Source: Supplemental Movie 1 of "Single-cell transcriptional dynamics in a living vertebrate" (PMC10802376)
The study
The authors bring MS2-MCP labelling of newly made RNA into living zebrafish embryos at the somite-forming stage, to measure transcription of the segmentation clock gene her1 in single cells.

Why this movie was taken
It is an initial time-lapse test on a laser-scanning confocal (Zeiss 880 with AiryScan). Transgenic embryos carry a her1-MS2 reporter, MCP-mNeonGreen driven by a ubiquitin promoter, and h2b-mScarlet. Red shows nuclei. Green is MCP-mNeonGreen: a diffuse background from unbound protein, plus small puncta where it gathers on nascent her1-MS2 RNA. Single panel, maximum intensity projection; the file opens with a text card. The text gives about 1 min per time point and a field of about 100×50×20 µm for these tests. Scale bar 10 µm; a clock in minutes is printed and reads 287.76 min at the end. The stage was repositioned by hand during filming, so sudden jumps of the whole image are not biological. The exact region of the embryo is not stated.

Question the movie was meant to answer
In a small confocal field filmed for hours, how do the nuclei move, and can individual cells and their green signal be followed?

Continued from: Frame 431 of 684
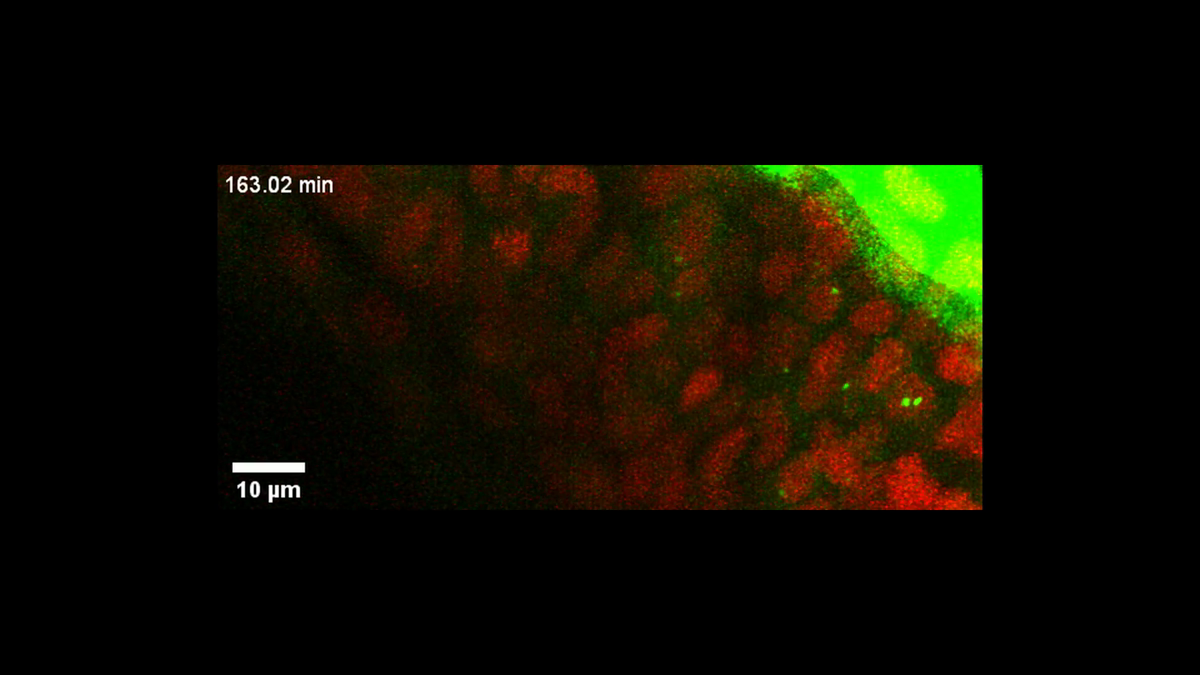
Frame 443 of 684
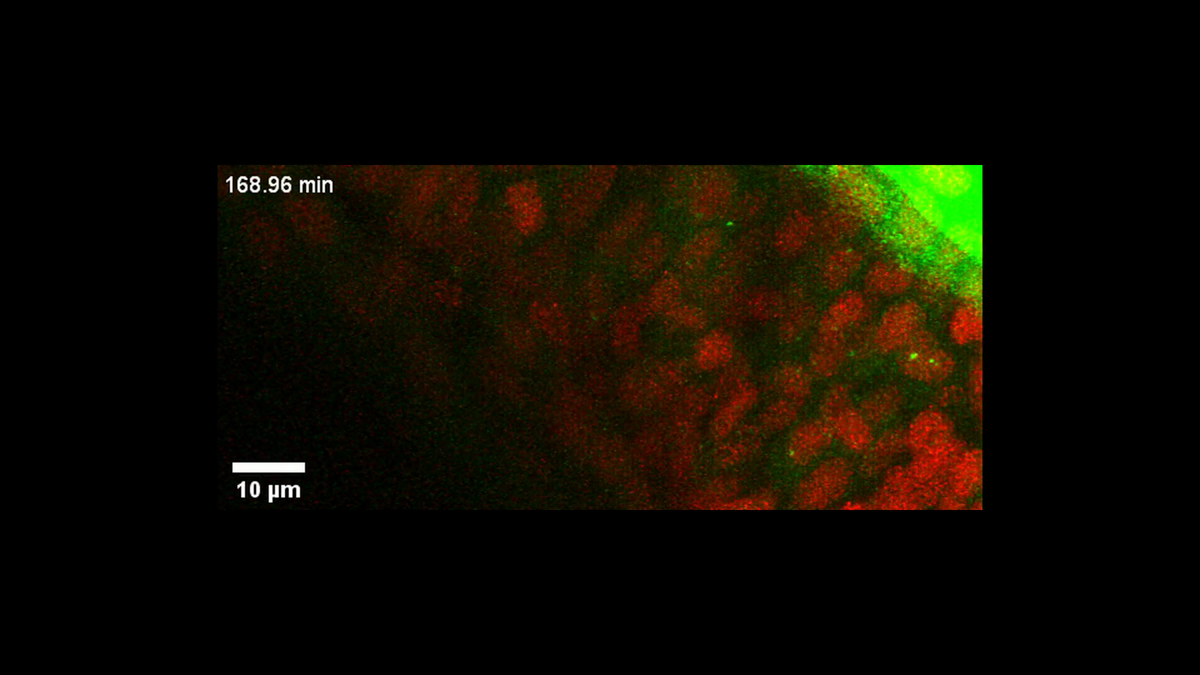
Most of the followed cells are coming off the her1 pulse, so this is probably its genuine decline, as the same nuclei now stay in view. In the doubly active nucleus one MCP punctum stays almost as bright over six minutes while the other falls by about a quarter by 169.0 min. A spot beside a neighbouring nucleus fades by more than half, and one in a cell closer to the skin weakens after 167 min. Falling initiation as Her1/Her7 accumulates would explain this, although slow focus drift could contribute.

The paired puncta stay in what looks like one nucleus while their separation varies between about 1.2 and 2.6 µm. That favours two separate reporter copies over replicated sister loci, which usually stay closer. Their unequal behaviour under what should be one repressor level fits independent initiation at each gene.

Further into the tissue, a spot beside two nuclei becomes clear between 166 and 168.3 min, so another cell may be firing later. Deep and near-skin nuclei shift together by about 5 µm, preserving neighbourhoods without obvious shear.

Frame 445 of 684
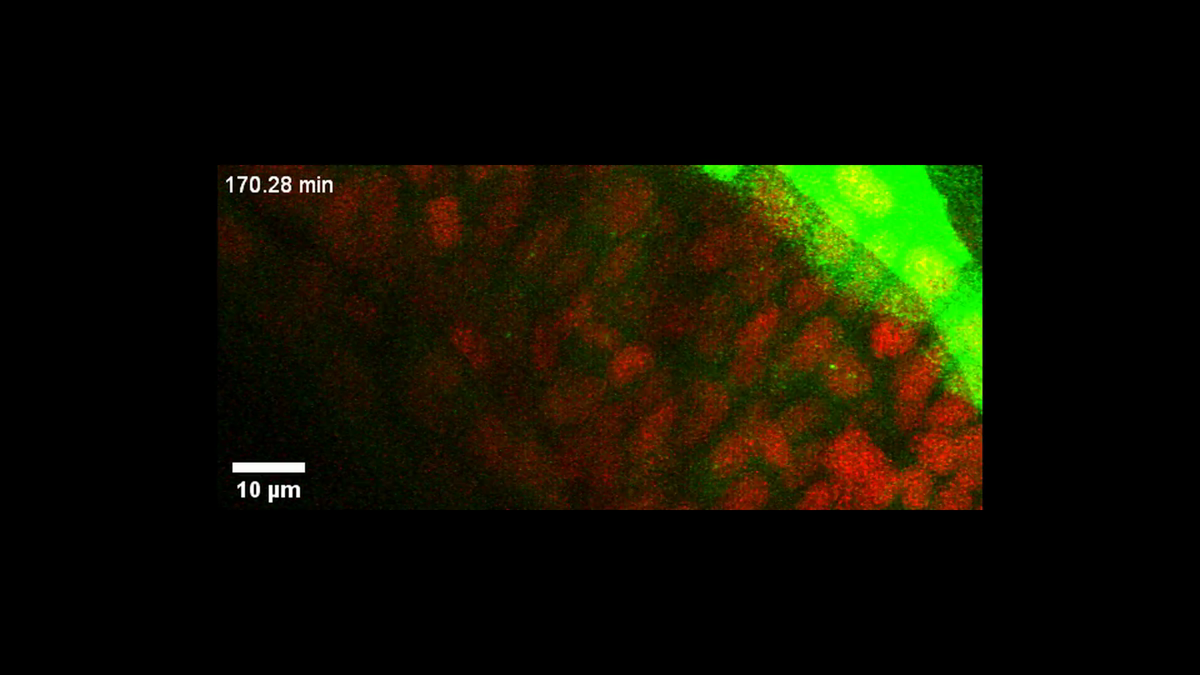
The doubly active cell keeps winding down its her1 burst, and its two reporter copies are shutting off unequally. One MCP punctum persists, slightly dimmer than at 169.0 min, while its partner drops to about half by 170.3 min. A shared repressor with independent initiation at each gene still fits, since one copy can fall minutes before the other. The spot farther into the tissue that had become clear by 168.3 min also drops to about half but stays detectable, so this later firing continues. Because several spots dim together across the stage move, part of the loss may reflect a small depth change.

Deep and near-skin nuclei all shift by about 11 µm with their arrangement intact, so this is a stage correction rather than tissue flow.

More of the skin enters view. Its MCP level steps abruptly at sharp borders that look like cell edges, suggesting that reporter expression differs between neighbouring skin cells. Beneath the brightest cells lie nuclei with intermediate MCP, probably a second epidermal layer, although oblique sampling of one layer could look similar.

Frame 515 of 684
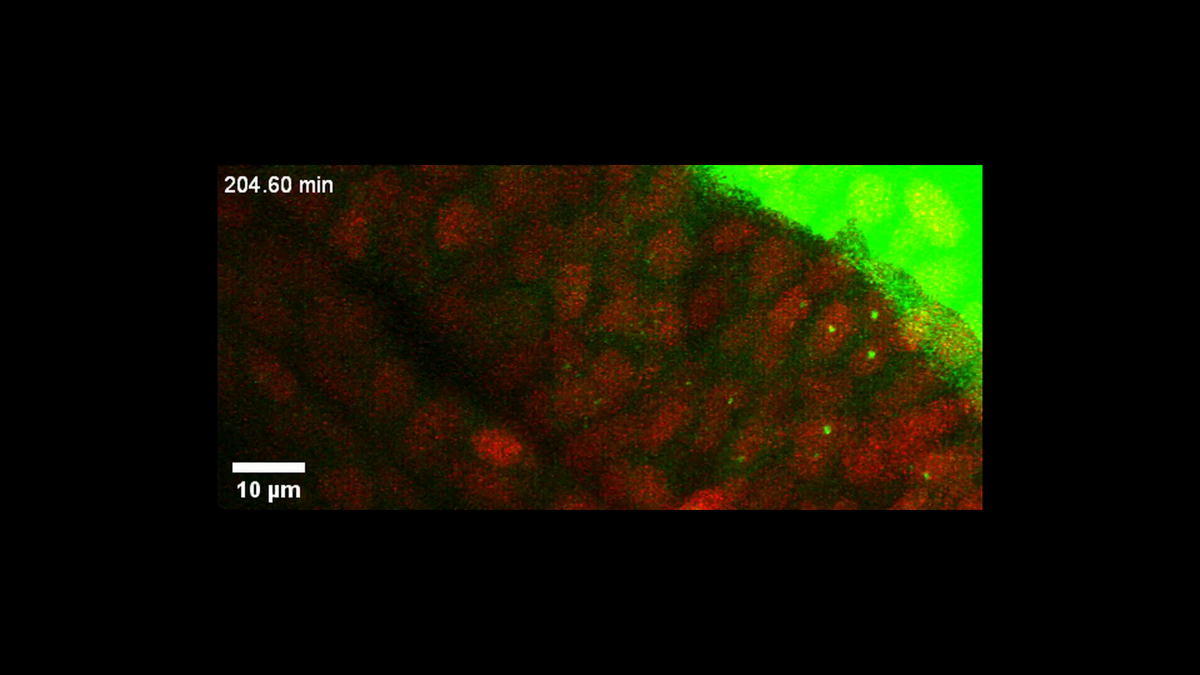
The inner cells pass through a staggered her1 lull and then enter a new pulse. The last MCP punctum of the doubly active cell is gone by about 176 min. A few scattered cells are on meanwhile: one a few rows in from about 176 to 193 min, and a much deeper one from about 179 to 190. One nucleus fires brightly at 184–189 min, is blank for about three minutes, then resumes by 193 min and stays on. That gap is far too short for a clock cycle, so it is more likely a pause between bursts, or a depth change. A neighbour gains a punctum at about 188 min and also stays on. Three cells just under the skin then go from little or no signal at 198.7 min to strong puncta at 204.6. Their nuclei keep their arrangement and H2B appearance, so this is probably genuine onset, as repressor decays and Notch-aligned neighbours restart together.

The strong burst at 152.5 min came about 50 min earlier. That could reflect a slowed clock, but different cells were sampled, so it is not a measured period.

A nucleus-poor cleft becomes clear from 188 min, probably a tissue boundary. Convincing puncta lie only on its skin-facing side, suggesting that the far tissue is not oscillating.

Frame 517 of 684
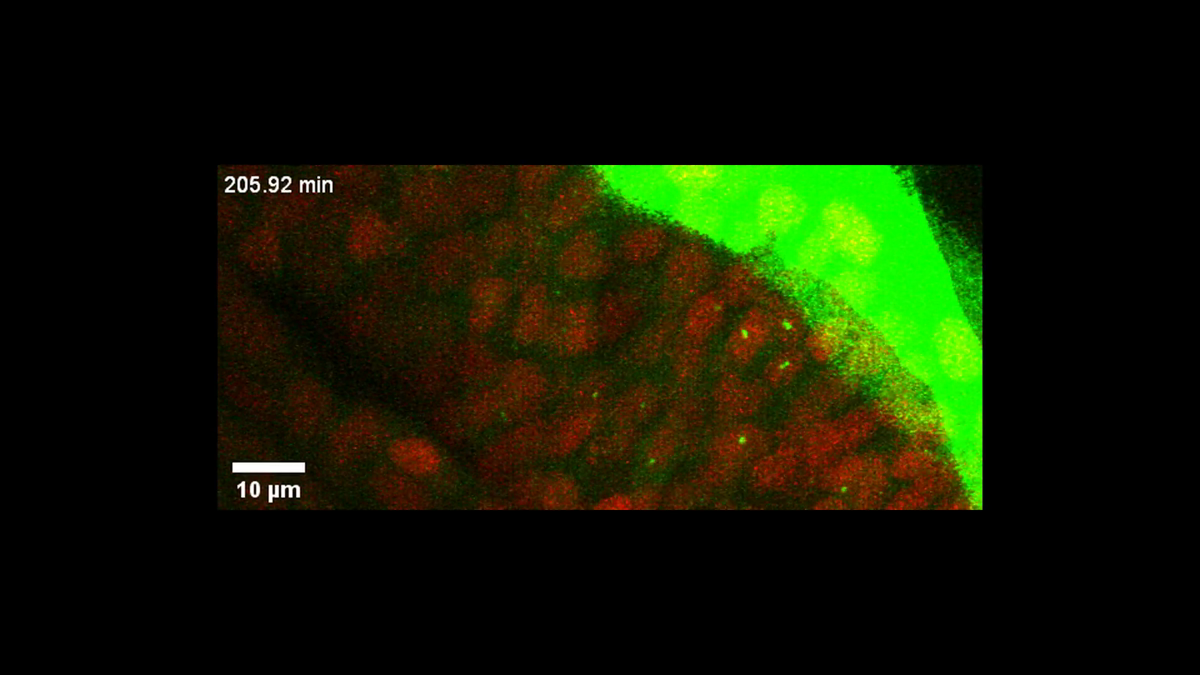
The three cells just under the skin that switched on by 204.6 min are still transcribing her1 at 205.9 min. Each keeps a strong MCP punctum, as does an active cell farther from the skin. Their persistence supports a real onset, since the same nuclei can be matched through the move. Weaker spots deeper in only flicker, with no clear new firing or shutdown.

Some puncta just under the skin now look elongated or two-lobed, in differing directions. Replicated sister loci partly separating could do this, but so could locus movement between optical slices, and the change is too brief to decide.

Skin, active cells and the bright nucleus beside the cleft all shift together by about 12 µm, so this is a stage correction. It exposes the skin's outer side, where MCP drops at a sharp border to a dimmer rim, then to a dark area, probably outside the embryo. The rim may be a neighbouring skin cell expressing less MCP, or the thin margin of the layer.

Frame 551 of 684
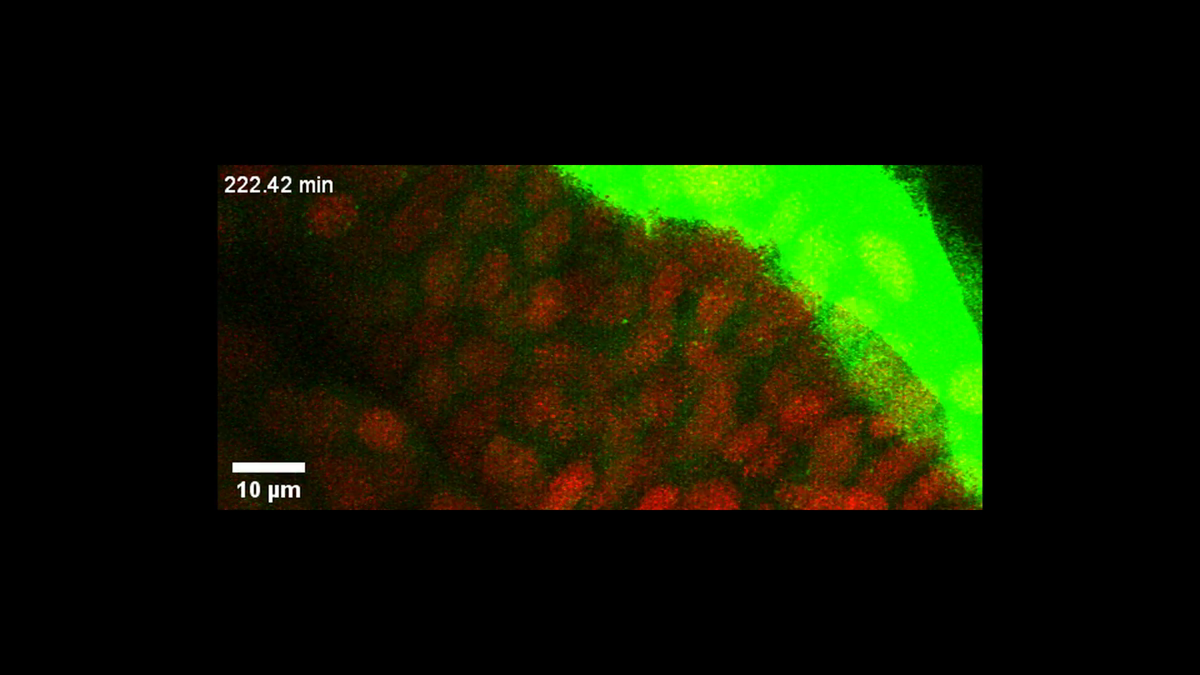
The followed cells under the skin complete their her1 pulse. Their three MCP puncta are strong at 208.6 min, weaker by 211.9–213.8, faint at 217.8, and almost gone by 222.4. With onset between 198.7 and 204.6 min, each was on for roughly 15–20 min, a complete on-off burst in trackable cells.

A fourth cell, one position deeper, runs several minutes later: it has a weak spot at 208.6 min, peaks at 211.9–213.8 as its neighbours fade, and is faint by 219.8. That lag fits approximate coupling, or a local phase gradient. Another active cell farther along the skin also goes off after 213.8 min. The nuclei keep their arrangement and H2B signal, so rising Her1/Her7 repression explains this better than depth loss.

The early two-lobed puncta become compact by 211.9 min, perhaps reflecting motion between slices. The fourth cell's pair instead separates from about 0.7 to 1.3 µm, favouring two loci, either sister loci or separate copies. One small deeper spot remains at 222.4 min.

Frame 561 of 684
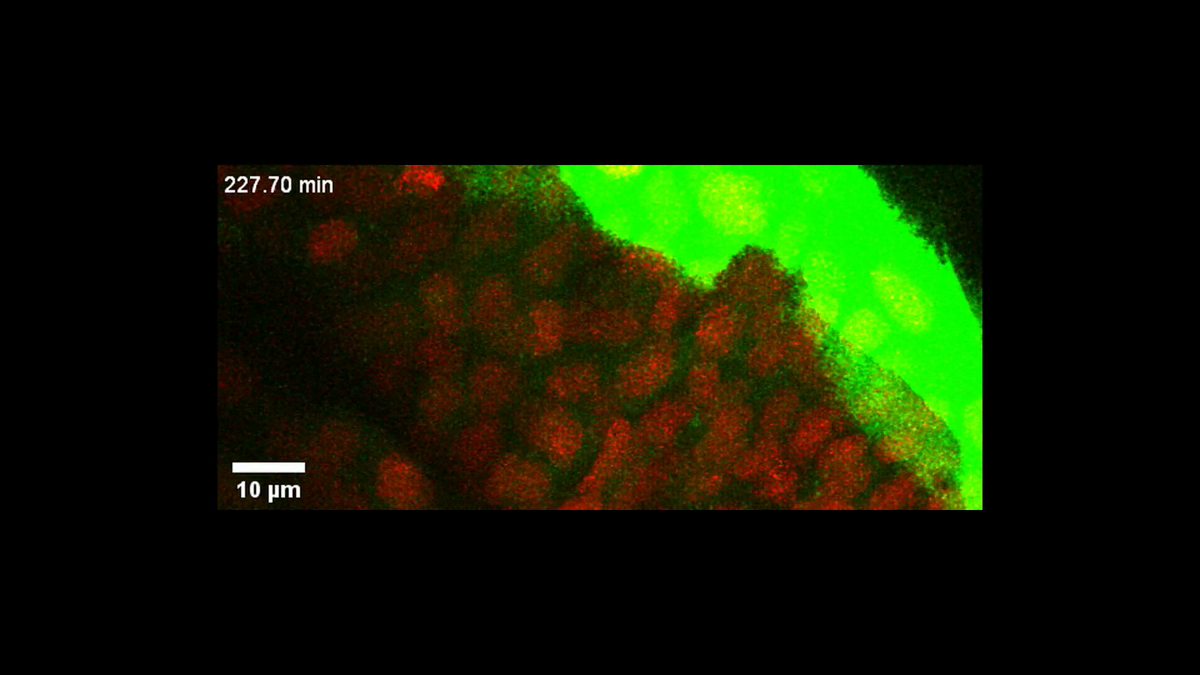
The inner cells are now in a her1 trough. The last compact MCP punctum dims from 222.4 min, is barely visible by 226.4 and is gone by 227.7, and no new nucleus fires convincingly. It lies in a gap with little H2B, so it could be a gene in a poorly sampled nucleus or a non-nuclear speck. The near-skin cells stay close to silent after their pulse, with only weak flickers in one of them, as expected while Her1/Her7 still represses.

A stage correction moves everything about 7 µm by 223.7 min. Afterwards the skin and the her1-expressing cells beneath it drift together by about 3–4 µm in 4 min, agreeing to within about 1 µm, so they show no renewed sliding. The nucleus beyond the cleft moves only about 1–2 µm and lags behind both. The slip is therefore across the cleft, suggesting that it separates mechanically distinct tissues.

The skin's new inward tongue appears with the correction, so it probably reflects changed depth rather than protrusion.

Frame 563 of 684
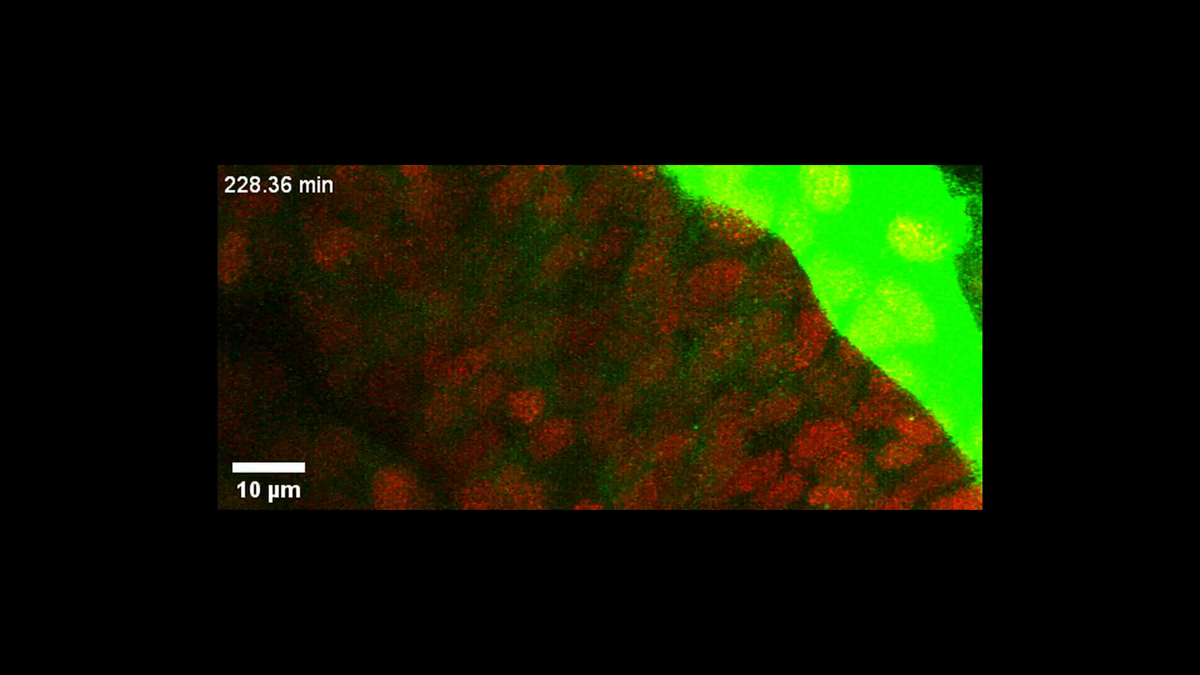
The inner cells are still close to a her1 trough, but not all are silent: one nucleus just beneath the skin holds a small, compact MCP punctum, and another faint speck lies deeper among the cells. Neither is a demonstrable onset. Within 40 seconds the nuclear pattern has been replaced rather than simply shifted, so a stage and focus correction has probably brought in different cells, and the silent ones I was following can no longer be matched. What the new view does show is that low activity is not confined to that earlier group, as most of the newly sampled nuclei also lack a punctum. That fits a locally shared low phase, although a poorer focal depth could hide weak sites.

The skin's inward tongue and the notch beside it are gone, leaving a smooth, sharp border with the inner cells. A tissue could hardly remodel this fast, which supports the tongue having been a depth effect rather than protrusion.

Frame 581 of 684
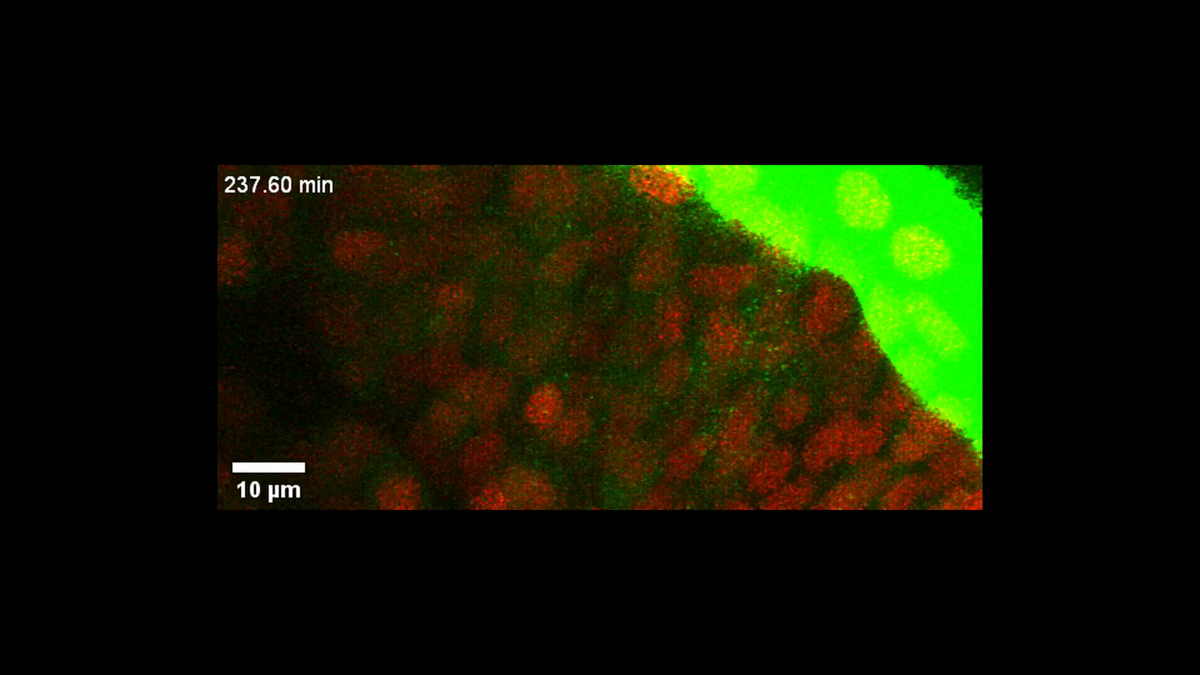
A patch of inner cells a few rows beneath the skin gains MCP signal, but this is not yet a clear her1 burst. The two isolated spots at 228.4 min are no longer distinct by 229.7. A few small specks then appear by 231.7 and multiply to about 234–236 min, and a scattered population remains at 237.6. Many lie between nuclei, and there seem too many for one or two reporter loci per cell. They could be released her1-MS2 RNAs carrying MCP, small MCP aggregates, or weak sites in poorly sampled nuclei. Their timing, about 30 min after the pulse that began near 204 min, would suit a new clock cycle, but different cells are in view.

Differential movement continues around the skin. Two skin nuclei draw gradually from about 15 to 11 µm apart, perhaps because they occupy different sliding layers. The nucleus beneath them appears rounder and shifts roughly 4 µm relative to deeper neighbours, while the skin border forms a shoulder around it; a depth change may contribute.

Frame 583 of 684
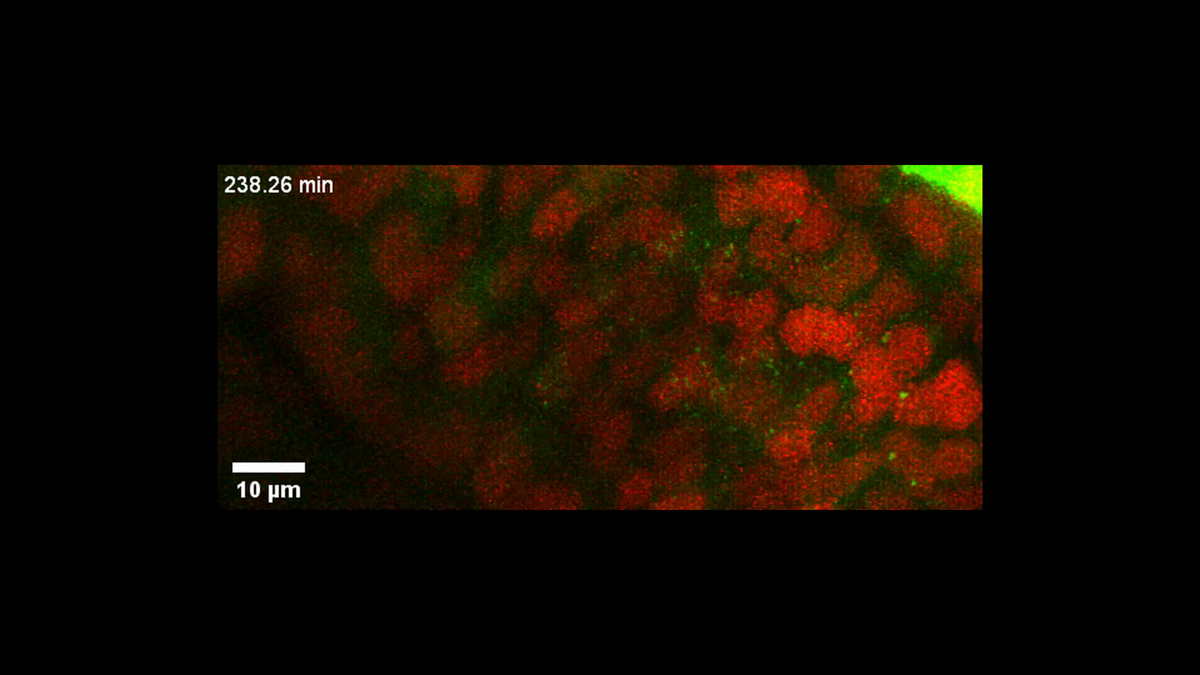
Some inner cells are probably transcribing her1, but no onset can be read here. In 40 seconds most of the skin leaves view and deeper nuclei appear with brighter H2B and new neighbours, which means a stage and focus correction rather than tissue flow. Three or so compact MCP puncta now stand out among the nuclei a few rows beneath the skin, brighter than the fine specks around them. At least one sits at a nuclear edge or between two nuclei, so not all are secure transcription sites. If they are, these cells were already on when they came into view, and most of their neighbours are not.

The fine specks persist at this new depth, and many still lie in the gaps between nuclei that are now well sampled. That weakens my idea that they were weak sites in poorly sampled nuclei, and favours MCP on released RNA or small aggregates. They are therefore poor evidence for a new clock pulse.

